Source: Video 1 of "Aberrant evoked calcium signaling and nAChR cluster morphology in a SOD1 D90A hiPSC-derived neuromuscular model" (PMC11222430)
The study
The authors grow skeletal muscle cells from human induced pluripotent stem cells (hiPSC), either control or carrying the ALS-linked SOD1 D90A mutation, and compare their differentiation, their acetylcholine receptors and their calcium signals, with or without hiPSC-derived motor neurons.

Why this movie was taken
It belongs to a functional test of myotubes after 4 days of differentiation. By file order this is the control culture without α-bungarotoxin (a blocker of nicotinic acetylcholine receptors); no genotype is visible in the first and last frames, and the text does not say which control line is shown. No motor neurons are present. Cells are loaded with the calcium dye Fluo4 (grey, brighter when cytoplasmic calcium rises). One confocal field, 20x objective, 2 s between frames, 70 frames. By the protocol, plain N2-based medium is added after about 30 s as a fluid-addition control, and acetylcholine (ACh, 500 nM final) after about 1 min; on-screen labels mark the additions. Scale bar 100 µm.

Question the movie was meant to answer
Does Fluo4 signal in these cells change after either addition, and if so when, in which cells and for how long?

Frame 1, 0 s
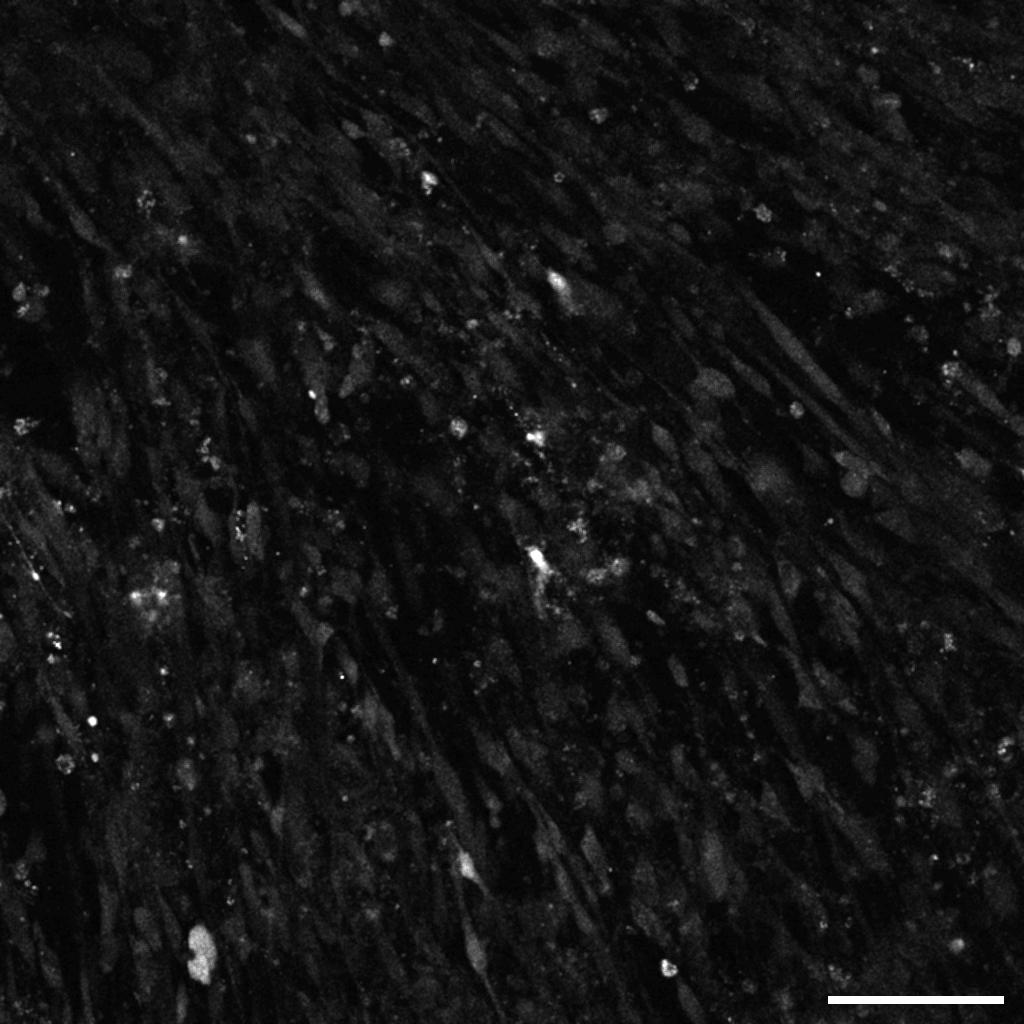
This is a culture of human iPSC-derived muscle cells four days into differentiation, when myoblasts are expected to be aligning and fusing into young myotubes. Long, thin, roughly parallel cells fit that stage, lying among shorter spindle-shaped and rounded cells that may be unfused or non-muscle; Fluo4 alone cannot identify them.

In skeletal muscle, acetylcholine opens nicotinic receptors, cation channels that depolarise the membrane. Voltage-sensing Cav1.1 then triggers ryanodine receptors to release calcium from the sarcoplasmic reticulum, some calcium also enters through the plasma membrane, and SERCA pumps it back into the store. With no motor neurons here, the added ACh replaces the nerve, so a response would require the cells to carry functional receptors and at least part of this machinery. The medium addition first tests whether flow or mechanical disturbance alone moves calcium.

Before any addition, most cells, including the elongated ones, hold a low, even Fluo4 signal, consistent with resting calcium. A few compact cells are much brighter: they may be spontaneously active, calcium-overloaded or dying, or simply richer in dye, and one frame cannot separate these. The small bright specks are probably debris or dye trapped in organelles.

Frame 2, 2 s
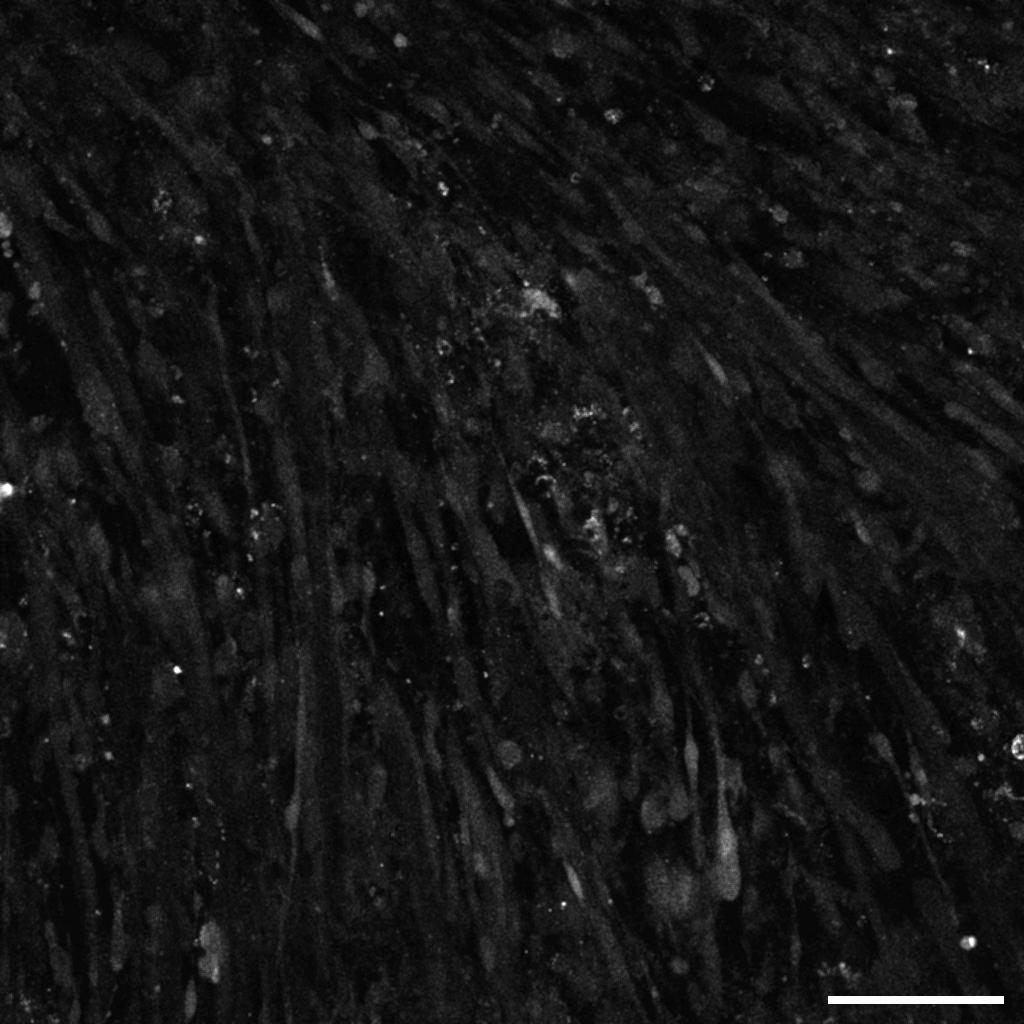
The muscle cells have probably not changed their calcium between these frames. The confocal section has moved to another depth in a layered culture, with a sideways shift of about 8 µm, so differences in Fluo4 cannot be read as signalling. Elongated cells could not form or fuse in 2 s, yet long, parallel, myotube-like cells now run through areas where short, rounded profiles dominated, while clusters of specks reappear slightly displaced.

Several of the compact bright cells from the first frame are now dim or missing. A fast calcium decline could do this in one cell, but simultaneous changes in shape and texture across the field favour their lying mostly outside this plane. The first frame is therefore a poor baseline for cells in this new plane.

In this plane the long cells hold low, fairly even Fluo4, consistent with resting calcium. A few slender or club-shaped cells are brighter, from higher calcium, more dye or greater thickness. Neither addition is marked yet.

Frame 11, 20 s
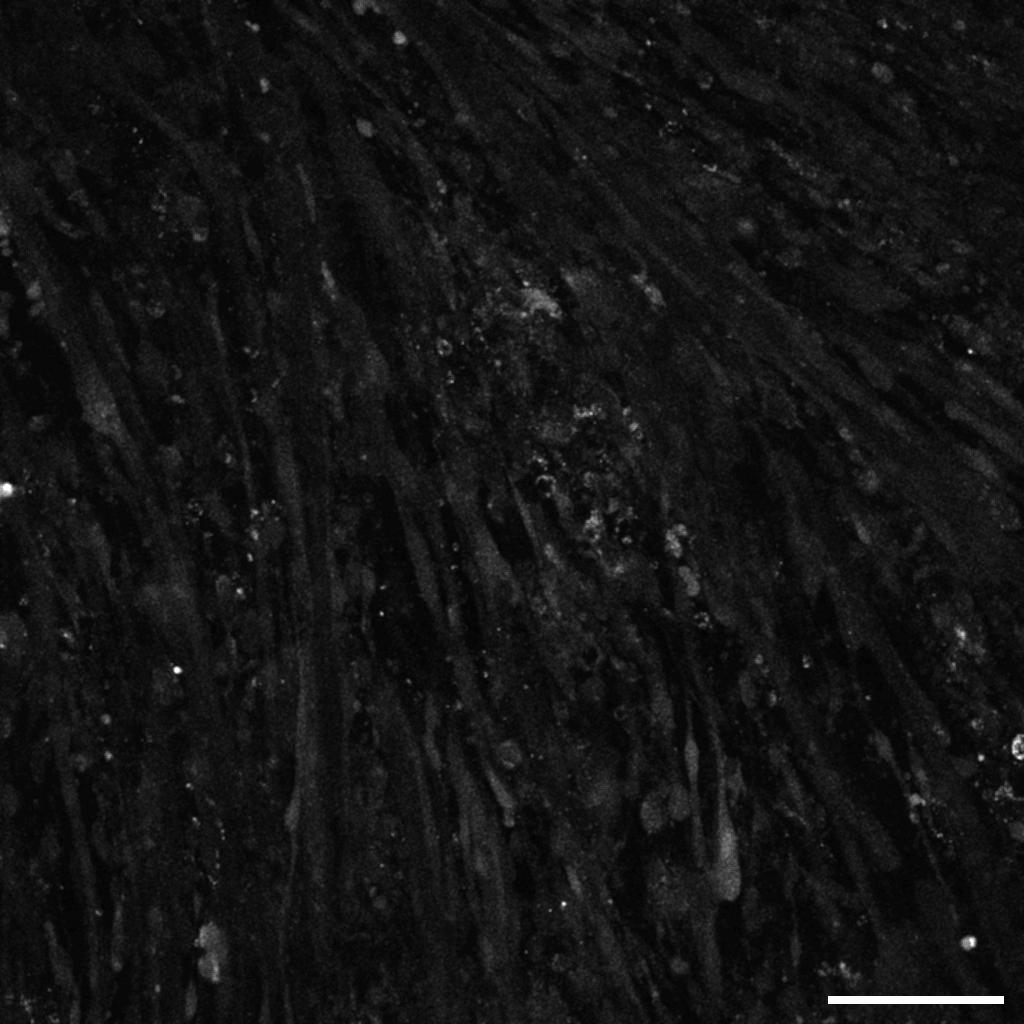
Most of the muscle cells stay at rest before any addition: the long, myotube-like cells keep low, even Fluo4, with no wave or synchronous rise passing between them. A few slender cells, however, are spontaneously active. One lying alone among the aligned cells loses most of its brightness by about 8 s, and another beside the central debris fades more slowly through 20 s. A third, further along the aligned cells, fires twice: it peaks at 4 s, falls by 8 s, brightens again at 10 s and is dim by 16-18 s. A separate cell nearby flashes once at 10 s and is back at rest by 14 s.

Nearby debris and cell outlines hold their place, so changing calcium explains these events better than another focus shift, although texture in one part of the field still changes between 2 and 4 s. Clearance by SERCA and membrane extrusion is the likely mechanism of each fall, and a cell that fires again within 6 s must keep a calcium source ready to reopen. The club-shaped cell stays bright, which fits sustained calcium, dye load or thickness.

With neither addition marked, this isolated activity is the background against which any ACh response must be judged.

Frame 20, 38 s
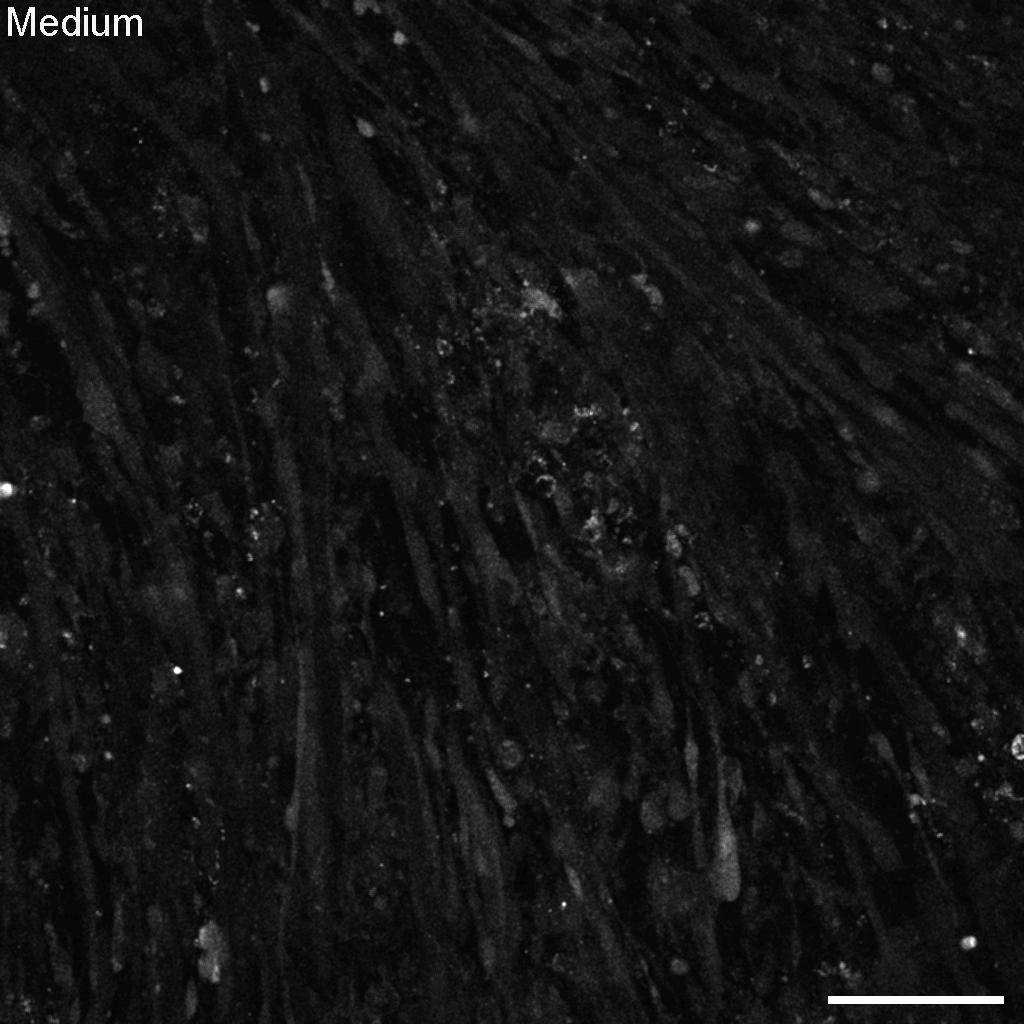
The long, myotube-like cells stay at rest through the medium addition, marked from 28 s: their Fluo4 remains low and even at 38 s, with no shared rise or spreading wave. Fluid flow alone therefore does not trigger a collective calcium release, at least in these first 10 s.

A few individual cells do change, and several did so before the label. One slender cell flashes at 22 s and dims within 2 s, part of another elongated cell brightens at 24-26 s, and a small cell with a rounded end flashes at 26 s. After the label, one rounded cell among the aligned cells begins to brighten by 30 s, is bright by 32 s, strongest at 34 s and already dimmer by 38 s, while its neighbours and nearby debris hold their place. That fits a single-cell calcium rise, although its blurred outline could also mean a cell bulging into this plane. Several short cells in the upper part of the culture are also modestly brighter by 38 s. Mechanical stimulation could contribute to the rounded cell's rise, perhaps through stretch-sensitive channels, but the earlier flashes make spontaneous activity equally plausible. ACh has not been marked yet.

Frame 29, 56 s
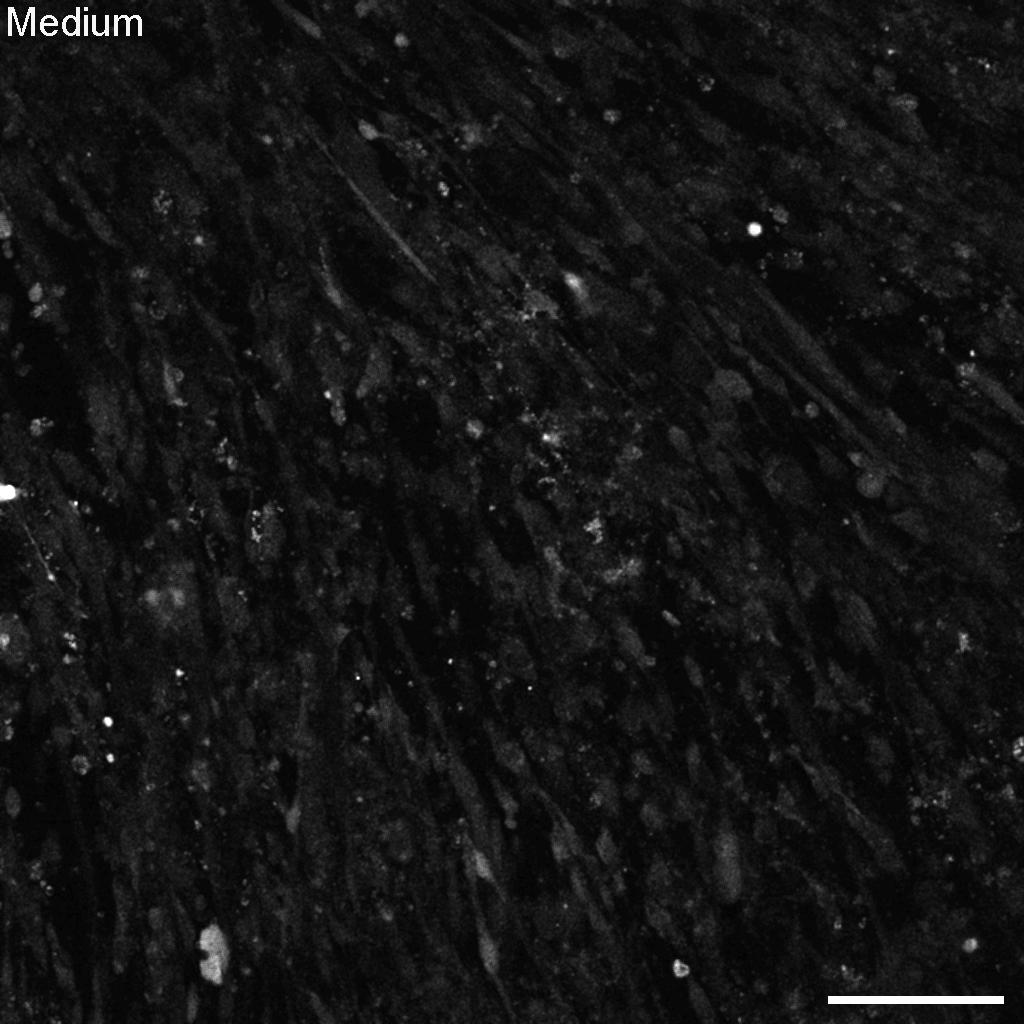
The muscle cells still show no collective calcium response to medium 28 s after its label appeared, only isolated single-cell events. One elongated cell lights up along about 70 µm at 40 s, having been dim at 38 s, and is back at rest by 44 s while its aligned neighbours stay dim. That speed suggests brief store release followed by rapid SERCA reuptake, and its confinement suggests that the signal is not passed to adjacent cells through cytoplasm or gap junctions. The rounded cell that peaked at 34 s fades through 48 s, supporting a slower calcium transient.

Two further flashes are repeats. The short cell at 44 s, among the aligned cells on the opposite side, already fired at 4 and 10 s, and the slender cell at 46 s was equally bright at 2 and 22 s. Cells that fire before and after the label are probably spontaneously active, and local rises are about as frequent in the 20 s after the label as in the 20 s before it, so medium shows no clear effect on this activity.

From about 50 s the focal plane drifts again: long cells give way to rounded profiles and specks across the culture. The dimmer club-shaped cell and newly bright slender processes therefore cannot be read as calcium changes. ACh is still unmarked, so its baseline must come from this new plane.

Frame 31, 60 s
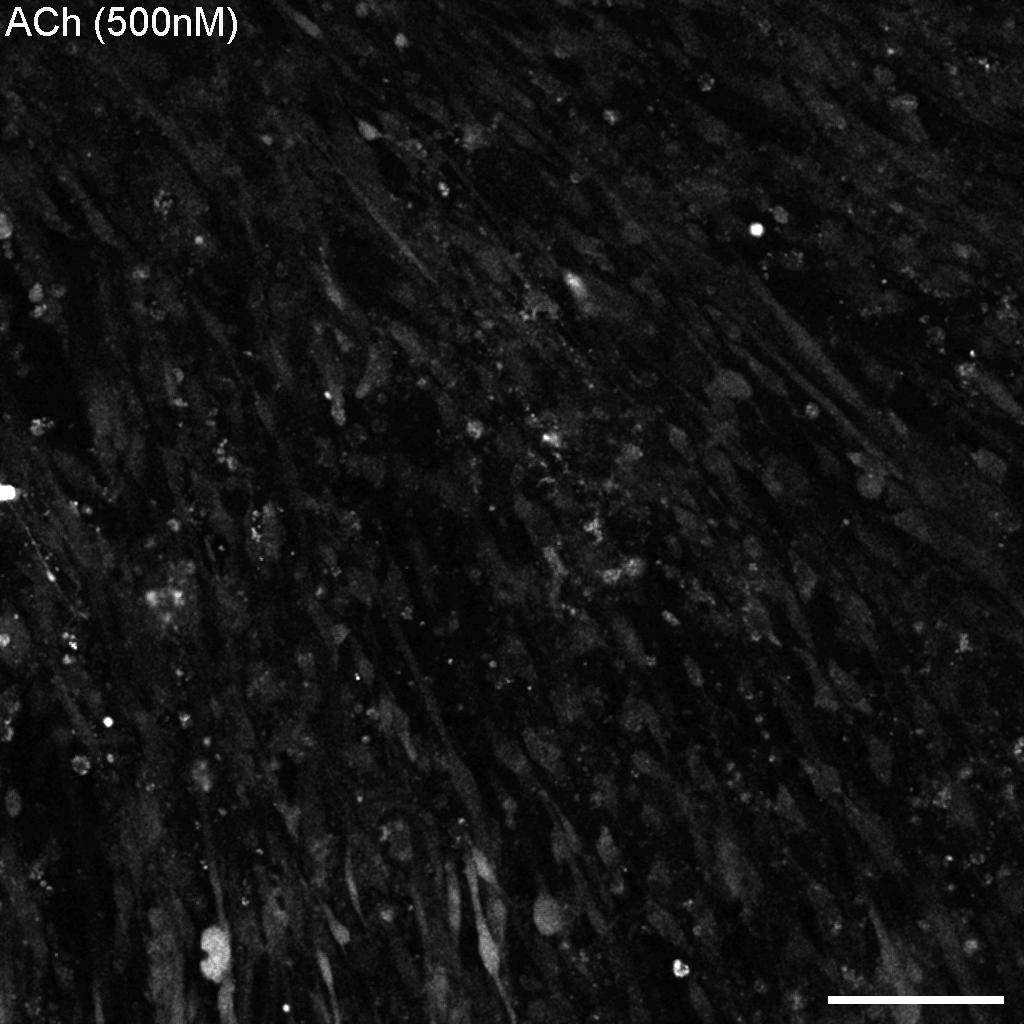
The muscle cells are probably starting to respond to ACh. They look unchanged when its label appears at 58 s, but by 60 s a group of neighbouring elongated and club-shaped cells, with at least one rounded cell, has brightened together around the two spindle-shaped cells that were already visible. Earlier events involved single cells, so this shared rise is new. It fits nicotinic receptors opening and depolarising several cells at once, with calcium then coming from the store, through the membrane, or both; Fluo4 cannot separate these.

The rise is confined to one edge of the culture, with a fainter broad cell brightening farther along it, while most long cells elsewhere stay dim. ACh may have reached that edge first, or the confocal may have scanned it last, catching a later moment of the same response. Some cell outlines elsewhere also change, so a focus shift contributes and could explain some of the newly visible cells. Persistence and spread over the next frames will test the response.

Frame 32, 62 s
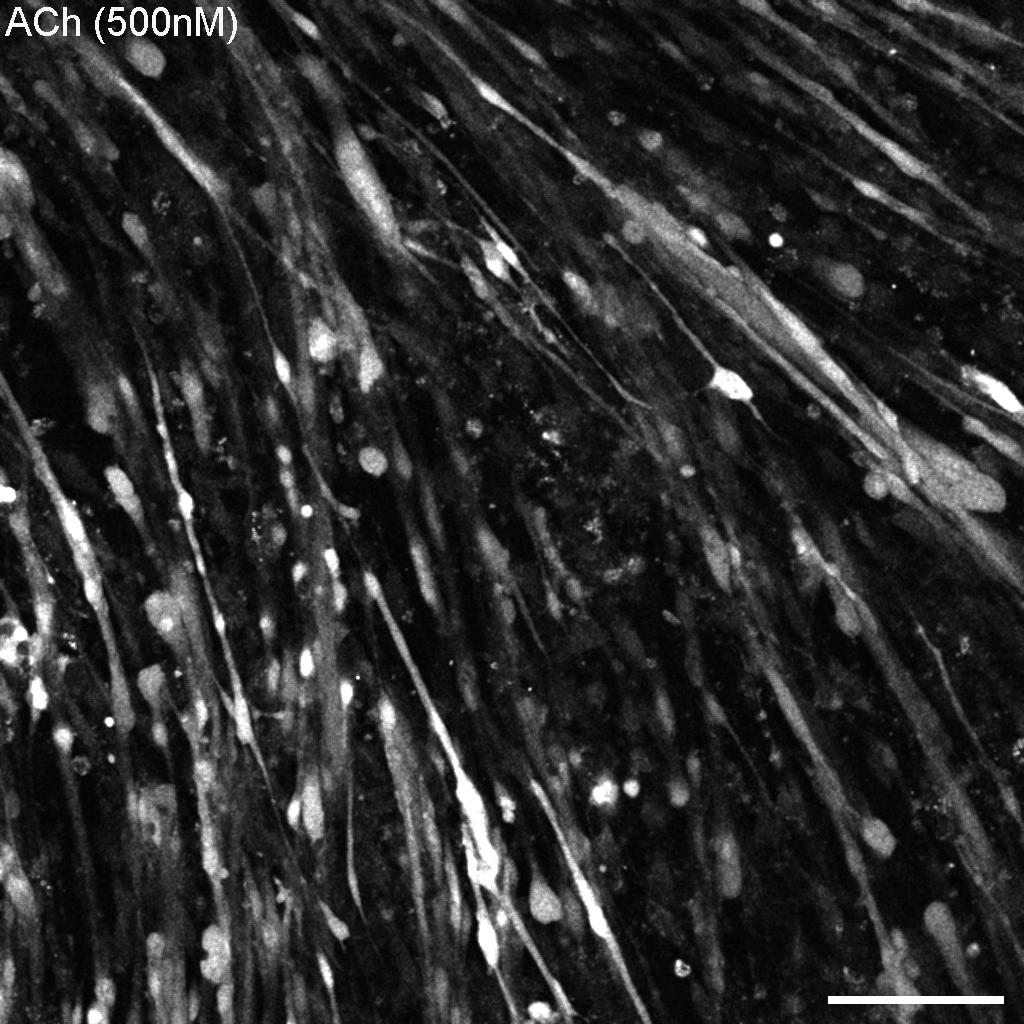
The muscle cells now respond to ACh across the whole culture: within 2 s most long, aligned cells go from barely visible to bright, many along 100-300 µm of their length. Several specks and debris clusters keep their places, so although a small focus change or movement may contribute, rising calcium must explain most of it. Medium alone gave nothing comparable, which argues for ACh itself.

The near-simultaneous rise along whole cells is too fast for calcium diffusing from one end. It fits nicotinic receptors spread over nerve-free myotubes, with depolarisation carrying the signal to the stores; muscarinic receptors cannot be excluded. Because the rest of the culture followed within one frame, the edge-first rise at 60 s was probably caught late in the scan and was genuine.

The response looks uneven. Some elongated cells and compact cells with thin processes are very bright, while others stay dim, perhaps reflecting differences in receptors, maturity, dye or thickness, or myotubes lying partly outside this confocal plane.

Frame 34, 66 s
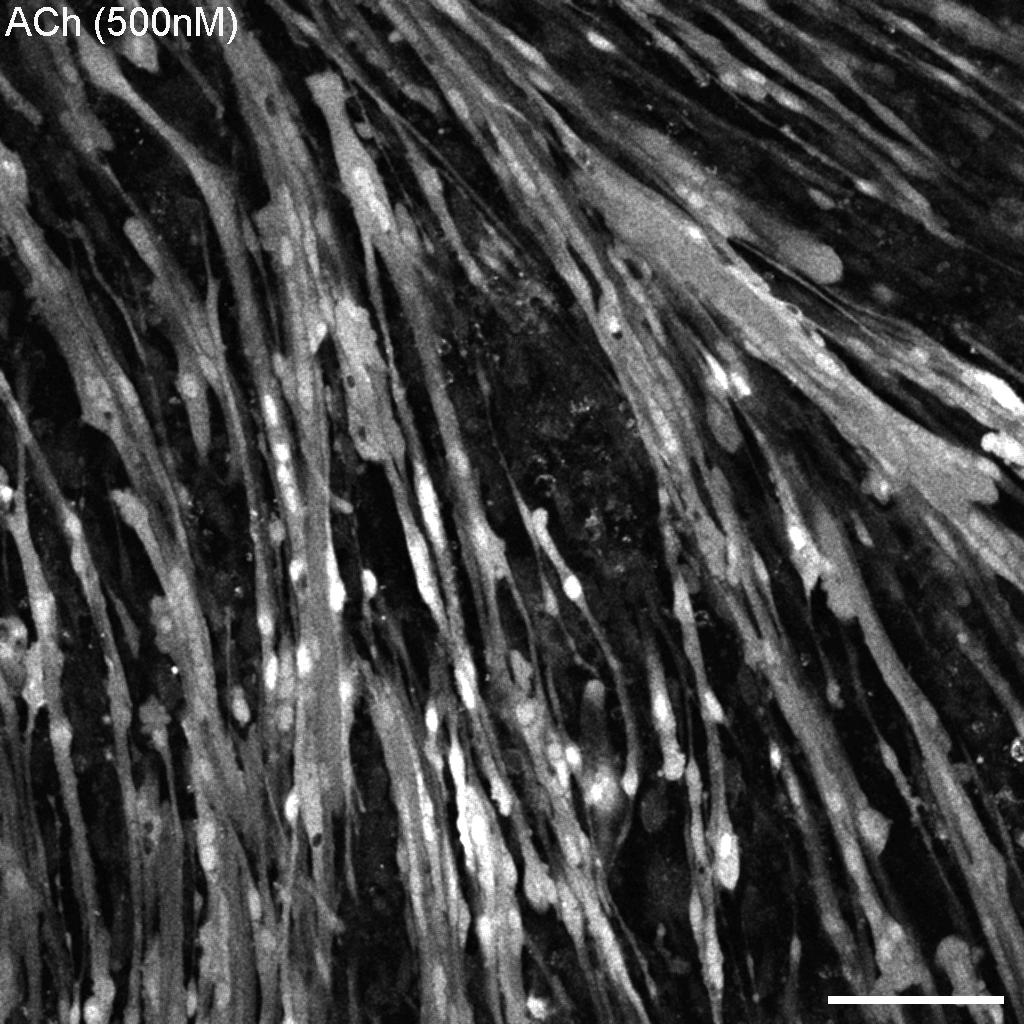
The myotubes are holding high calcium several seconds into the ACh response. Between 62 and 64 s most responding cells stay bright; some broad myotubes brighten slightly and a few thin cells look a little dimmer.

The much larger change at 66 s is mainly a focus shift, because compact cells with thin processes and many rounded cells vanish while broad myotubes appear with sharp edges. The fair comparison is therefore with the myotube layer seen before 50 s, when long cells were dim. The myotubes are now about four to five times brighter than in that layer, along hundreds of micrometres and across most bundles, which supports a real, widespread calcium rise. Much of the apparent unevenness at 62 s probably came from myotubes lying outside that plane.

Sustained signal suggests that release and entry still match or outpace SERCA clearance while ACh remains, though Fluo4 kinetics also slow any fall. Rows of brighter ovals within or beside the myotubes may be aligned nuclei or small attached cells.

